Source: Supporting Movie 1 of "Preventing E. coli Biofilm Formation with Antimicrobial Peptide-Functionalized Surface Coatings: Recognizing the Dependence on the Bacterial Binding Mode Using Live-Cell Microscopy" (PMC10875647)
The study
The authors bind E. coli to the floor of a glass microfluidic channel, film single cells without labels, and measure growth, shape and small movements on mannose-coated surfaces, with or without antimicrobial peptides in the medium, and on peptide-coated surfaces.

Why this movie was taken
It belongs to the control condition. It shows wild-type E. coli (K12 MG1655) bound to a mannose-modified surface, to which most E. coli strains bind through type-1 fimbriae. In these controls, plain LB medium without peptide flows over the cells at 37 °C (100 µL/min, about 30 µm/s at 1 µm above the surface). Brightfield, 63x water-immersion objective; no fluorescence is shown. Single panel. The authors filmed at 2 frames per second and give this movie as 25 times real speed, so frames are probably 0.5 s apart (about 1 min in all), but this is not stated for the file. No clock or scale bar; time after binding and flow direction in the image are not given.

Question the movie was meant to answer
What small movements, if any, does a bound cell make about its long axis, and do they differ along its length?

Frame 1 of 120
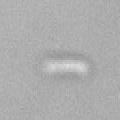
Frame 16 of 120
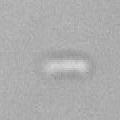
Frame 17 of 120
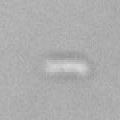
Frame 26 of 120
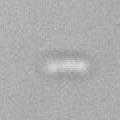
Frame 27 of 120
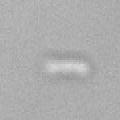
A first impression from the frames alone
The lying cell is held as if hinged near one pole. In the frames the lateral motion grows along the body, from almost none at the quieter pole, through about half at midcell, to most at the mobile pole. The same pattern recurs in steps 16-17, 26-27, 46-47, 49-50, 68-70 and 72-73. The whole body moves the same way, so this is not a seesaw about midcell. Type-1 fimbriae are known to project all round the cell, so an evenly bound lying rod would be expected to hold along its length. Inference: the effective grip is uneven, with more, shorter or tauter FimH bonds near one pole. This could come from where the cell first landed, from flow pulling the upstream tethers taut (FimH is a catch bond), or from old-pole/new-pole differences. The fimbriae are not visible and the flow direction is not given.

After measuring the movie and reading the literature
Mannose-bound E. coli swings about one pole
In the one film of a bacterium stuck to a sugar-coated glass floor, the cell does not rock about its middle, as its paper says, but flicks from side to side like a rod pinned near one end; what pins it was not seen.

First, what cannot be shown. There is one film of one mannose-bound cell. Flow direction, pole age and fimbriae are not visible, and no control in these files separates causes. The source's plots over many cells (Fig. 2g, Fig. S3A) are nearly symmetric, so nothing here says that mannose-bound cells in general are hinged at a pole.

What is seen is firm for this cell. A rod gripped evenly should shake equally along its length or rock about its middle. Tracked column by column, its left end is still almost within error and its right end swings with an SD of about 0.7 pixel, with single-frame jumps of up to 3 pixels, all parts moving the same way. Three methods place the pivot at or near the left end, at 0.05 to 0.14 of the bright length by the two with error bars, and frame-to-frame steps alone give 0.06. Simulated cells turning about their middle gave 0.50 after the same kind of compression. Midcell moves about half as much as the tip by two methods; template matching gives only a fifth, unexplained. Frames 68-70 are an out-and-back pair.

The motion is quick jitter with little memory, not slow rocking. A rough stiffness estimate (inference) suggests several bonds or a patch, not a free hinge.

On the peptide coating, a pivot near one end is clear in 2 of 4 films, Movies 4 and 5. Movie 3 moves at both ends, and Movie 6 is near symmetric once drift is removed. Movie 5 is a cell without type-1 fimbriae, so such a pivot does not need them. That weakens the proposal of taut FimH bonds, while leaving uneven grip as the best description. The source's upstream fixed point for peptide-bound cells and the shared orientation of the films suggest that the held end lies upstream; this is inference.

The useful point is narrow. The source cites this movie for cells that rock "slowly, rather than twist, symmetrically around their centers", and the filmed cell does not do that. It may be an unrepresentative example, or one of several one-ended cells that averaging hides. Polar, asymmetric attachment under flow is already reported, with the old pole about half as mobile as the new (PMC11263347). What is left as new is one fine-grained profile and a mismatch between a movie and its description. Single-cell pivot positions against flow direction and pole age, from the authors' existing recordings, would settle it.

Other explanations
(a) Old-pole asymmetry: untested here. For: PMC11263347 reports the old pole of dividing E. coli moving about half as much as the new one. Against: does not itself predict the same image side. 0.35, compatible with (b).
(b) Flow alignment: a flow-aligned cell trails from where it is held best. For: 4 of 5 cells clearly off centre on the same side, alignment, one fimbria-less cell too. Against: flow not shown; Movie 6 near centre. 0.5, overlapping (a).
(c) FimH catch-bond tightening of upstream tethers: no test possible; the similar pivot in one fimA cell argues it is not needed. 0.15.
(d) Membrane patch rather than fimbriae: For: the source attributes such motion to a patch. Against: mannose is a fimbrial ligand, and this cell's angle SD (about 1 degree) is smaller than in Movies 3-4 (3.4-4.9). 0.25.
(e) Symmetric rocking about the centre in this cell: pivot 0.05-0.14, simulations of it give 0.50. Below 0.03.
(f) Compression, drift or focus: simulations, step-only pivot 0.06, still quiet pole. Below 0.03; compression may bias the exact pivot and the template profile.
(g) Roll of a bowed cell about its long axis: should move middle and ends oppositely; not seen in the main mode, but the template kink near x=70 leaves a small contribution open. 0.1.
(h) Flagellar drive of jitter: not testable. 0.05.

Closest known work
PMC11263347 (opened, passages), nearest: E. coli under flow, pole mean square displacements; states adhesion is generally asymmetric and polar, old pole about half as mobile as new in dividers, non-dividers held at both poles. Same: one-pole-dominant grip of lying E. coli in flow. What is left: a displacement profile along one mannose-bound cell at presumed 0.5 s, showing the pivot near the pole, and its conflict with the source's description.
PMC10875647 (source, opened): upstream pivot on peptide coating; the opposite claimed for mannose.
PMC5491521 (opened, passages): Brownian motion of adhering cocci through reversible tethers; no rod pivot.
PMC3683016 (opened, passages): type-1 pili as extensible tethers in flow; no along-body wiggle in the passages read.
PMC4929528 (abstract only): shear-enhanced FimH adhesion; not posture.

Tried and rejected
Duplicate frames: none. Compression-grid artefact, midcell seesaw, pure translation: rejected by simulation. Slow rocking: rejected, lag-1 autocorrelation 0.15-0.18. Slow drift as source of the pivot: rejected for the main movie, step-only pivot 0.06, but not for Movie 6, whose pivot moves to 0.45. My earlier statement that the pattern repeats in 3-4 of 4 films with the left end quieter in all five was too wide; now 2 of 4 clear. Template midcell value 0.20 is unexplained: it was not reproduced by simulation. Tip-intensity correlation (-0.82) not used, since a fixed box dims as the tip moves. Literature searches gave nothing closer than PMC11263347.

